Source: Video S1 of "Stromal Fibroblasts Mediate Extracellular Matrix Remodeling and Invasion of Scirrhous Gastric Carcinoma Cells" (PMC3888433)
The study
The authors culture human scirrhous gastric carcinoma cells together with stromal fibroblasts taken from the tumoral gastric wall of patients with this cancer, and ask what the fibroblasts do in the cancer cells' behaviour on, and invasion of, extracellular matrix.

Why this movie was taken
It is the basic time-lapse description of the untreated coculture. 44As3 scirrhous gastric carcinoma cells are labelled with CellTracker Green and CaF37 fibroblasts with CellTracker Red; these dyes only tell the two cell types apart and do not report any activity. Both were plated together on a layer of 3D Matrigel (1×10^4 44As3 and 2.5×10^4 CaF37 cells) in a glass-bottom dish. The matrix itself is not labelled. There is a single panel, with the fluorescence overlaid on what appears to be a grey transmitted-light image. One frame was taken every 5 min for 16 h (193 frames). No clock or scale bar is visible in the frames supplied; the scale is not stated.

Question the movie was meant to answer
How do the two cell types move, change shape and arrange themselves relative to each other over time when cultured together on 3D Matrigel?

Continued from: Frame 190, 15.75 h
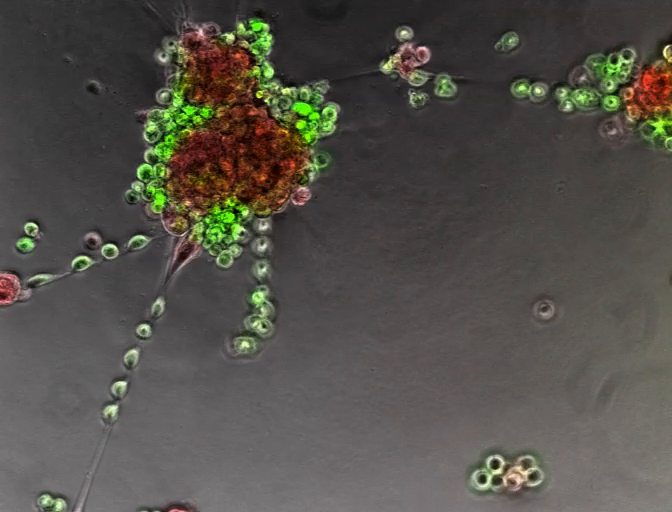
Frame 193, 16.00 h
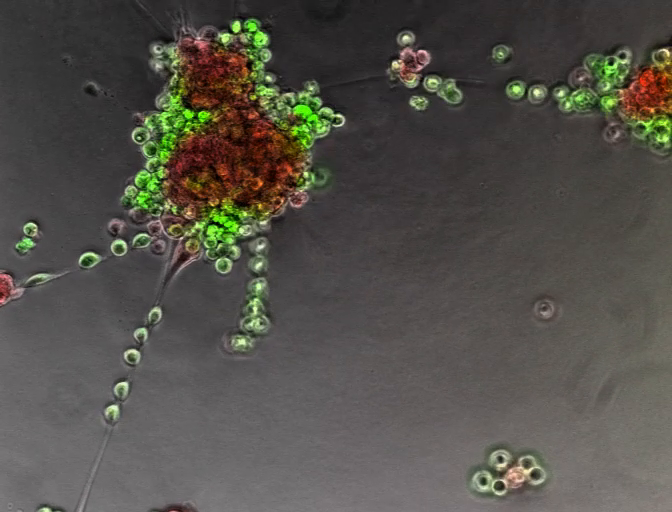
The CaF37 mass remains a contractile hub at the end of the recording, with its 44As3 cells moving at its edges and along its links. On the left-hand file, the two middle carcinoma cells travel toward the mass by more than half a cell diameter and gain on the cell ahead, while the outer fibroblast retreats and the 44As3 cell attached to it barely moves. Neither end of this file is heading massward, so the middle cells are probably crawling along it rather than being carried. On the neighbouring taut strand, the two leading 44As3 cells move away from the mass, but the tapered fibroblast at the mass shifts the same way by a similar amount and the outer cells hardly move. There the inner end is probably being carried or compressed as the mass moves outward, and crawling need not be involved.

Faint round cells appear at the mass's lower-left corner by 15.92 h, perhaps squeezed out or newly in focus. The right-edge clump moves slightly inward and the gap to the upper-right cluster narrows, but an unlinked cell below stays put, so matrix drag is not detectable there.

The coculture ends as a fibroblast-rich core flanked by carcinoma cells, with no clear invasion into the gel visible.

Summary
CaF37 fibroblasts gather the coculture by contraction, and 44As3 cells line up, ride and probably crawl along the resulting tension axes. At 0.00 h both populations are mostly round, with many fibroblasts already clumped. Fibroblast clumps compact by 0.67 h, send processes across gaps from about 1.2 h, and turn strands into broad, shortening bridges by 2.67 h; some links are mixed relays of a fibroblast process and 44As3 cells (3.25 h). Actomyosin traction through cells and soft Matrigel probably drives this; neither was labelled. Central clumps merge between 4.8 and 6.0 h, and the left-hand cluster abuts them by 6.58 h. Meanwhile, 44As3 cells become spindle-shaped and form files that break, bunch and reform. Some unlinked cells move with nearby clumps, suggesting matrix drag, although one barely attached fibroblast slides alone. One bridge snaps at 9.67–9.75 h and its clump springs outward together with unlinked cells beyond it, while a competing traction axis forms at lower left. A second spheroid then joins from above (11.8–15.75 h). By 16.00 h a fibroblast-rich core is flanked by carcinoma cells, with files and taut strands radiating from it.

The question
The movie answers this well for arrangement, less so for mechanism. Scattered round cells and clumps (0.00 h) become bridged aggregates with aligned 44As3 files (2.67 and 6.00 h), then a consolidated hub fringed by carcinoma cells (9.92 and 16.00 h). Fibroblasts extend processes, contract and round into spheroids; carcinoma cells alternate between spindle and round shapes. The study's companion movies help, one field each. 44As3 cells alone stay round and clumped and hardly move beads in the gel; CaF37 cells alone compact and drag beads inward; in coculture the beads in open gel move about 1.5–6 times further than with CaF37 alone, and 44As3 files appear. With H1152 a stretched network persists, whereas the vehicle control collapses into a large mass, so contractility probably drives the gathering. In this movie alone crawling and drag cannot be fully separated, and invasion below the focal plane cannot be excluded: none is clear here, but such foci are reported to invade Matrigel with fibroblasts at their centre and leading front (PMC4695876).

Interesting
1. On the left-hand file at 15.75–16.00 h, the middle 44As3 cells travel toward the hub although the outer fibroblast retreats and the file's ends do not move massward. The strand may be a track for active crawling. Confidence is moderate because the interval is short. Bead-labelled gel would allow local matrix motion to be subtracted; actin and collagen/laminin labels would identify the strand.

2. From 13.75 to 16.00 h, fibroblasts form the core, replace part of a carcinoma-filled seam and leave 44As3 cells mainly at the flanks. Stronger fibroblast cohesion or cortical tension could sort them. The projected pattern is clear; its cause and depth are uncertain. Confocal stacks with cadherin knockdown or myosin inhibition in each cell type would test this.

3. Bridge failure at 9.67–9.75 h is followed by outward recoil of the clump and, less strongly, of unlinked cells beyond it. Opposing tensions therefore shape the network, and the gel probably carries part of them. Confidence is fairly high for tension, moderate for the gel's share. Laser-cutting bridges with and without blebbistatin, with traction microscopy, could measure each share.

